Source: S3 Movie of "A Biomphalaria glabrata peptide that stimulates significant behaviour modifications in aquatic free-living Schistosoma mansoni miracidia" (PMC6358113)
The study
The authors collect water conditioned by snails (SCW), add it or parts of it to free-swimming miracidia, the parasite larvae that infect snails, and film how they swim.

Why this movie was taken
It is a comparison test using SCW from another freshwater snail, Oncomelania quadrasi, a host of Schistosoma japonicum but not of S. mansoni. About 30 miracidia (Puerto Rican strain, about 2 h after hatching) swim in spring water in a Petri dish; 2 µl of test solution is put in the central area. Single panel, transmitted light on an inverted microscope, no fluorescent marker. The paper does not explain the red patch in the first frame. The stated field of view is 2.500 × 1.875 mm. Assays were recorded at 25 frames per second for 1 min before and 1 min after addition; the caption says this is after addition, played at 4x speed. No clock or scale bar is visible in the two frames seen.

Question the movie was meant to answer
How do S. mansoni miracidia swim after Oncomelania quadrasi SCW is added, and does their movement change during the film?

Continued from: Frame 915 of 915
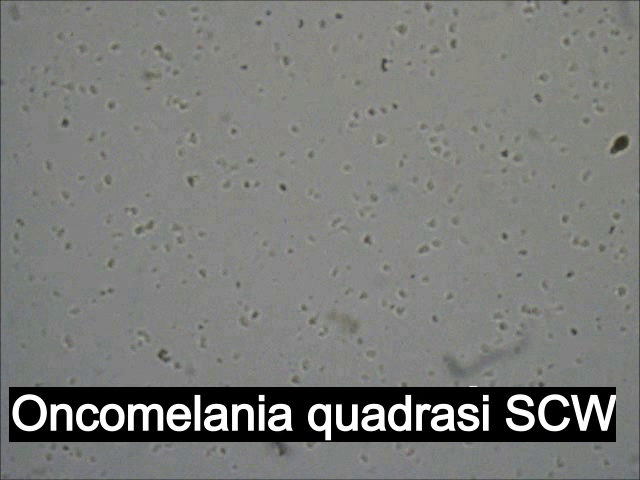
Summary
The *S. mansoni* miracidium swims with cilia and steers by bending its body wall. In other work, host-snail water makes larvae slow, turn more and stay longer in view (PMC9652980). No clock is visible; at 25–30 frames per second and 4x playback, the film covers roughly 2 minutes.

Before delivery (frames 1–225, about 30–37 s), seven larvae crossed the field, mostly in nearly straight runs of about 1.5–2.6 mm per second, close to the 2.2–2.4 mm per second reported in spring water (PMC3040701). A meniscus at frames 227–229, then a cleared zone by frame 231, suggest that snail water arrived only then. No larva crossed the treated area during the next 15–18 s (frames 231–361). Later visits there were six: a curved passage and a slow oval body that may be another animal (557–579), two straight cruises (695–699 and 721–727) and two slower, turning bodies (685–697 and 729–733). Away from the mark, one bent body tumbled at 0.2 mm per second (389–423) while others cruised at about 2 mm per second (417–431 and 847–861). Tapered dark bodies at frames 771–791, 827–843 and 911–915 did not swim.

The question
The movie answers this largely in the negative: after the probable addition of *O. quadrasi* water, miracidia keep passing through and are not retained at the mark. A swimmer is in view about 14% of the time before delivery and 15% after it while the mark is held still in view, and visits do not become more frequent. By contrast, in the study's movie with filtered *B. glabrata* water, the number of larvae in view rises from about one to four or more. Movement does vary during the film: slower, shortened or turning bodies are seen only after delivery. They are few, some are far from the mark and some may not be miracidia, so a weak effect on turning or speed cannot be excluded, but nothing resembles sustained circling near the source.

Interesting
1. A bent body wove and turned on nearly one spot about 3.5 mm from the mark while a slender larva ran straight past it (frames 389–431). This could be damage, spontaneous reorientation, contact with spread snail molecules or another animal. Confidence is high for the two behaviours and low for cause. Tracking the same larvae before and after spring water delivered identically would separate these.

2. The treated area was empty of larvae for 15–18 s after delivery, when about four visits were expected (frames 231–361). Chance, displacement by the jet or brief avoidance could explain it; confidence is low. Repeated deliveries of plain water and of snail water would tell. Delivery also cleared debris unevenly, mostly to one side of the mark, so an inert dye added to the snail water would map exposure.

3. Moving bodies ranged from slender, 125–150 µm and fast, to compact, 70–110 µm and slow. Muscle contraction during turns, tilt, ageing or other small animals could explain this. I am fairly confident of the link between shape and speed, less so of identity. Higher magnification showing the apical papilla and beating cilia would settle it.

